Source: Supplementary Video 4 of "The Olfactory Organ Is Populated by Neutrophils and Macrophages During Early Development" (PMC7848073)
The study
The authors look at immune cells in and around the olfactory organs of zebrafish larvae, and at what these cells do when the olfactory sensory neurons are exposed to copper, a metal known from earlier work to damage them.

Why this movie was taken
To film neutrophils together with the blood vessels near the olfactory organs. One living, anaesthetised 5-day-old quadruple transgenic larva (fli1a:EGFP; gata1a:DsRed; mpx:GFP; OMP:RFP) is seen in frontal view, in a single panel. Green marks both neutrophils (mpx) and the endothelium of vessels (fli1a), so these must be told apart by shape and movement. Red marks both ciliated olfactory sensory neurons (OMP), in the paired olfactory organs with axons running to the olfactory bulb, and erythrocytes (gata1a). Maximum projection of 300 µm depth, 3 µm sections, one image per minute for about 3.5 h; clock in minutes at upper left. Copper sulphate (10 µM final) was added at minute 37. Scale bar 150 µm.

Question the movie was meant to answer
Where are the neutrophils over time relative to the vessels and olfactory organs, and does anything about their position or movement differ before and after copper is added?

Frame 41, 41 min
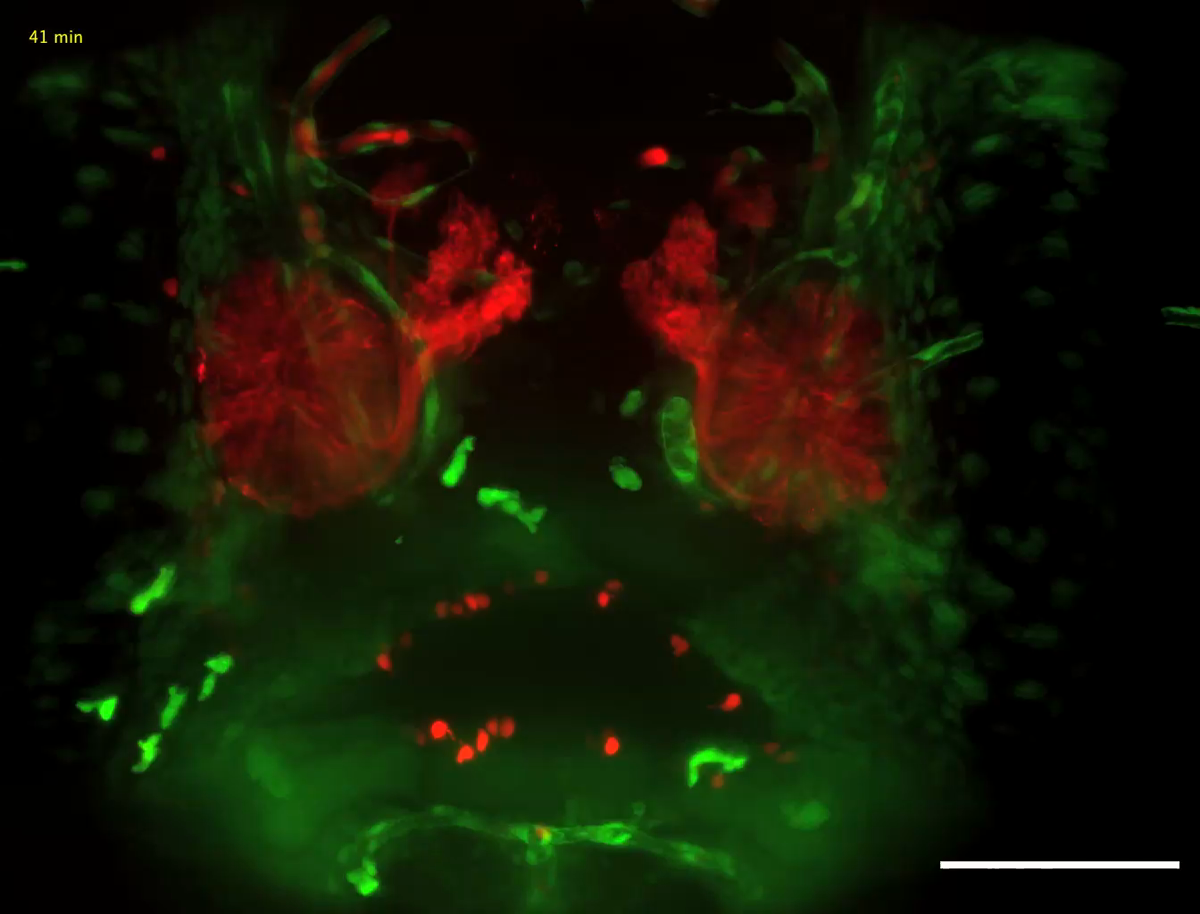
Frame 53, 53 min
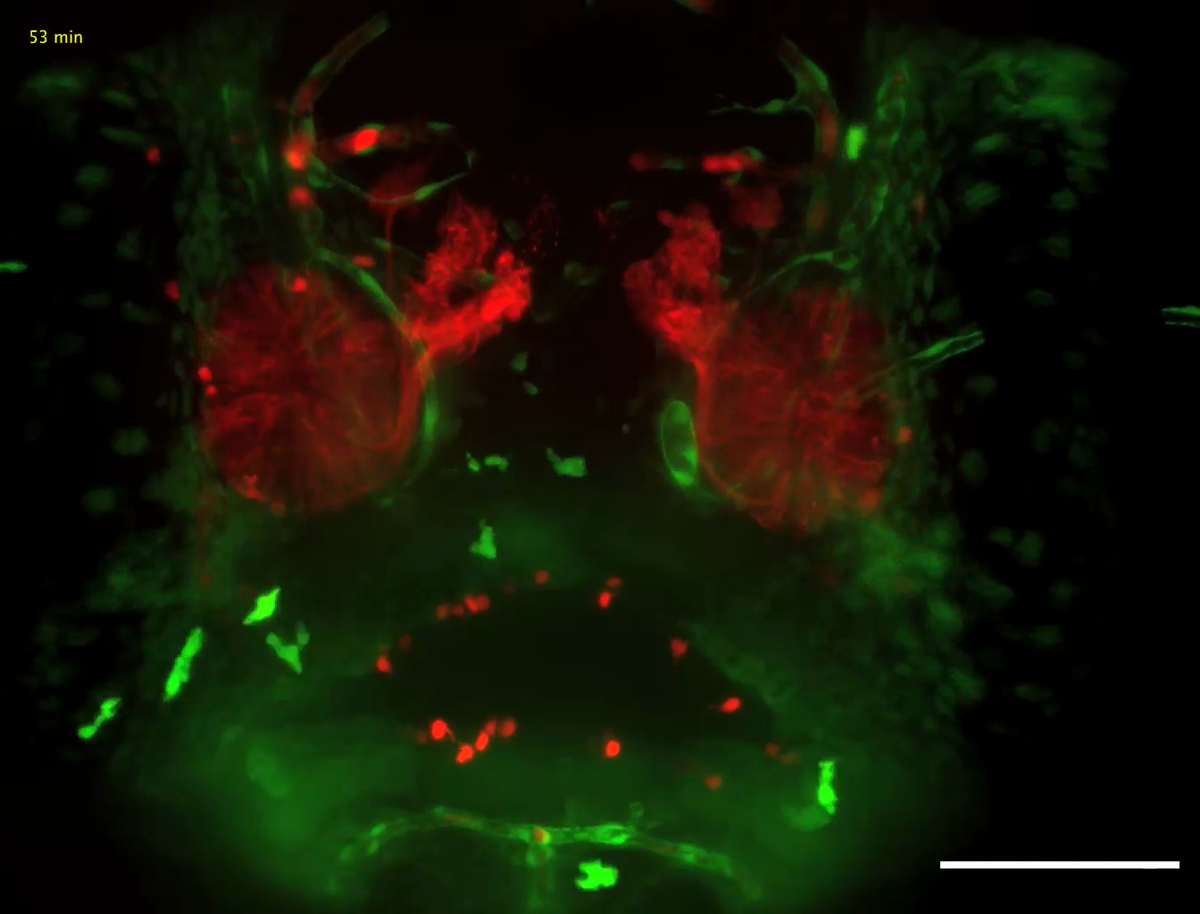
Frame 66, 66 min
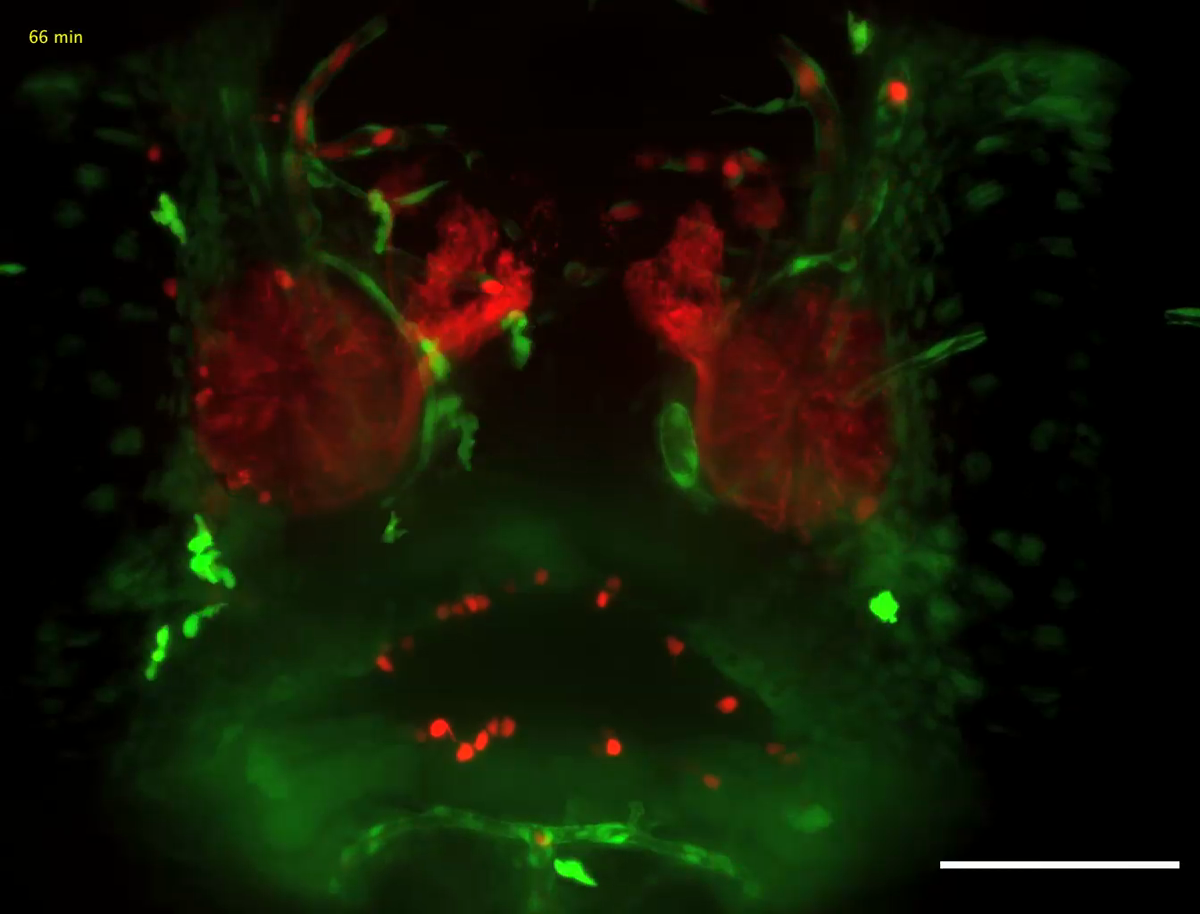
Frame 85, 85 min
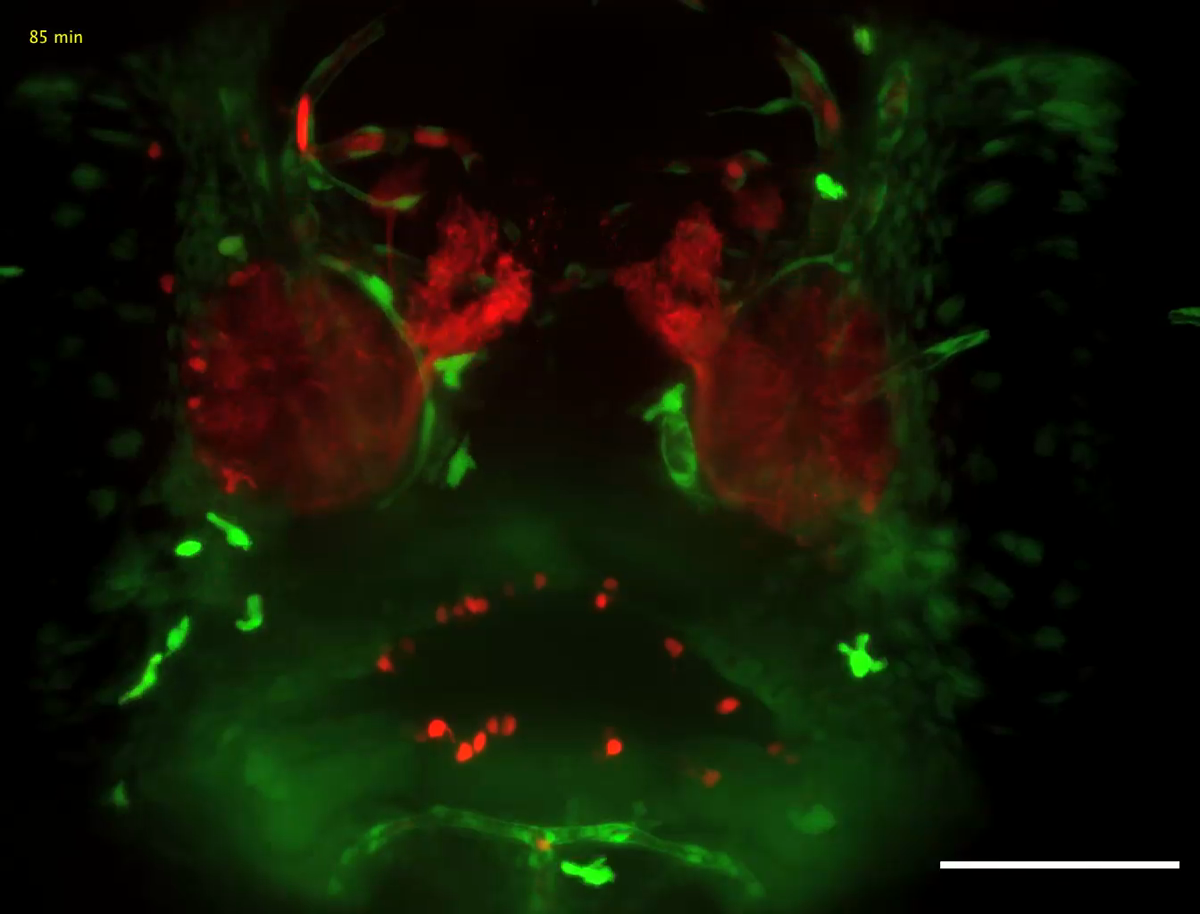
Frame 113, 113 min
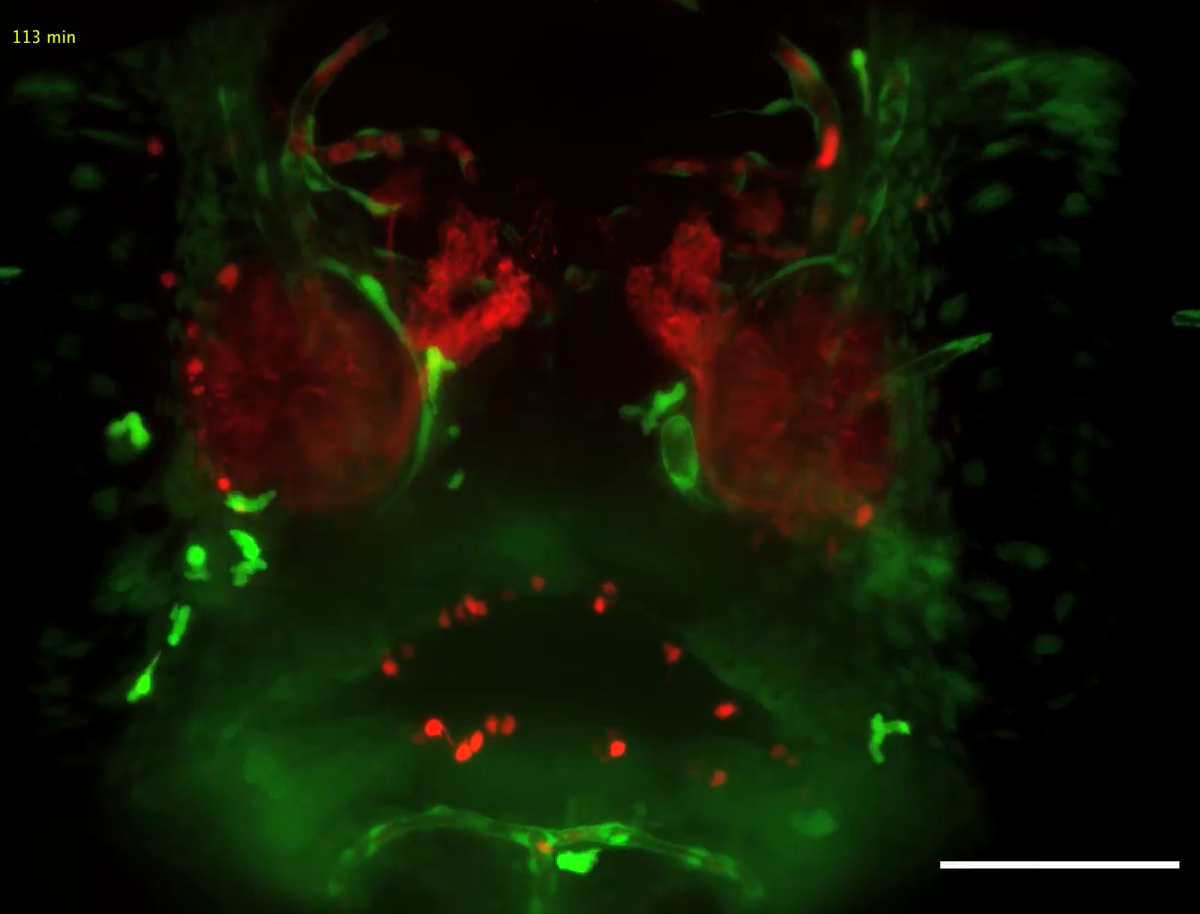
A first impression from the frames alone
Compact bright bodies build up as a beaded row on one organ's lateral rim before most neutrophils arrive. Frames: a bright elongated cell on this rim rounds up by 46 min, two round bodies lie there by about 52 min, and a row of several lines the rim by 63-119 min, while the rosette as a whole dims. They are not spread evenly over the organ. Inference: a vulnerable group of OMP-positive neurons may be rounding up or being expelled at one edge, or a local collector may gather debris. Stranded gata1a-positive erythrocytes in a marginal vessel would look the same, since both reporters share the channel.

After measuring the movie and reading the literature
Red beads on nose edge: probably scavenger cells
In one zebrafish larva, bright red beads build up along one edge of one smell organ after copper; they are probably resident scavenger cells holding red neuron material, because the bright cells there were already moving and branching before copper, but no scavenger-cell label was present to prove it.

No test available in these movies can identify the red bodies in Video 4. There is no macrophage label, OMP and gata1a share one colour, and no movie lacks copper. What follows is one larva and one of its two organs.

The row is there. Compact bodies on the left lateral rim go from 1-2 up to frame 55 to 7 at frame 120 with a low threshold. With a stricter one, the whole organ rises only from 2-3 to 3-6, so the size of the build-up partly depends on contrast against a dimming rosette. The right organ shows no build-up. Drift and repeated frames do not explain it.

The bright bodies do not begin at frame 46. All 3 that I followed by eye were present before copper. One travelled about 20 um to the rim by frame 16 and was mostly elongated or branched until frame 43. Two of 3 became compact 9-18 min after copper; the third stayed irregular. In the first, a hollow ring, a compact body, a dumbbell and then two bodies follow at frames 43-52, but this is a single event read by eye, because the tracker lost the cell.

Movement and branching before copper favour resident phagocytes over expelled neurons for these bodies. mpeg1+ cells line the same rim in Video 3, and the paper reports that perimeter macrophages swell, round and engulf OMP+ neurons. Erythrocytes alone are unlikely: Video 1 has bright bodies without gata1a, and Fig. 9A shows no such row with gata1a only (one still). Most later beads were not traced, and some may be dying neurons.

Several results go against a simple story. The first body was also compact at frames 1-5. Video 3 circularity shows no step at copper, and some mpeg1 cells were round beforehand. Video 1, the only movie with the same neuron reporter and a visible rim, has no row and no lasting rise. Neutrophils already visited the rim before copper, so "before most neutrophils" is weak.

The rounding of perimeter macrophages is in the source paper. The nearest outside paper opened shows macrophages taking up lateral-line hair-cell label within 10-20 min of a toxin. What is left as new is small: possible neuron label in mobile rim cells before injury, seen in one larva. Fig. 4 (TUNEL) was not opened.

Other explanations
(a) OMP+ neurons rounding up or being expelled: about 20% as the main source. For: the reporter, the dimming rosette, and the ring of frames 43-46 and the ventral ring of frames 47-56 that condenses to a bead by 62, which could be dying neurons. Against for body 1: it moved and branched along the rim before copper. The origin of most later beads was not traced, so a mixture of phagocytes and dying neurons is possible.
(b) Stranded gata1a+ erythrocytes: about 6%. For: shared channel, erythrocytes passing close by. Against: branching, slow steps, no clear vessel on that rim, bright bodies in Video 1 without gata1a, no such row in Fig. 9A with gata1a and no OMP (1 still image). A few red dots are present in that image, so single beads could be erythrocytes.
(c) Another phagocyte type (metaphocyte, microglia): about 4%, not separable here.
(d) Artefact for the existence of the bodies: <1%. For the size of the rise: a real contribution from falling background cannot be excluded.

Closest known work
Nearest: PMC7848073 (source, opened): same age, copper dose, perimeter and rounding, shown with mpeg1; already reports engulfment of OMP+ neurons. Left as new: only the sighting, in 1 larva, of mobile bright OMP/gata1a-channel bodies on the rim before copper.
PMC7820375 (opened, keyword passages): macrophages near lateral-line neuromasts enter within 10-20 min of neomycin and internalise hair-cell label; other organ and toxin.
PMC9186071 (opened, keyword passages): same group, adult olfactory neutrophils after copper; no such macrophage account in the passages returned.
Search abstracts only, not opened: PMC4553390 (microglia engulf dying spinal neurons), PMC4073275 (phagocytes clearing dead brain cells), PMC7237208 (metaphocytes).

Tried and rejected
Polar rim kymograph: no output. Video 3 mpeg1 circularity: no step at copper; the threshold merges touching cells, so it neither supports nor excludes rounding. Automatic track of body 1: lost at frames 43-73, then picked up a dimmer body. Video 1 bright-body counts: no lasting rise; right organ falls. Strict-threshold counts in Video 4: small rise on the left, none on the right. Neutrophil timing: green pixels near the rim before copper were as high as just after it. Green-channel check of red bodies: nothing beyond compression texture.

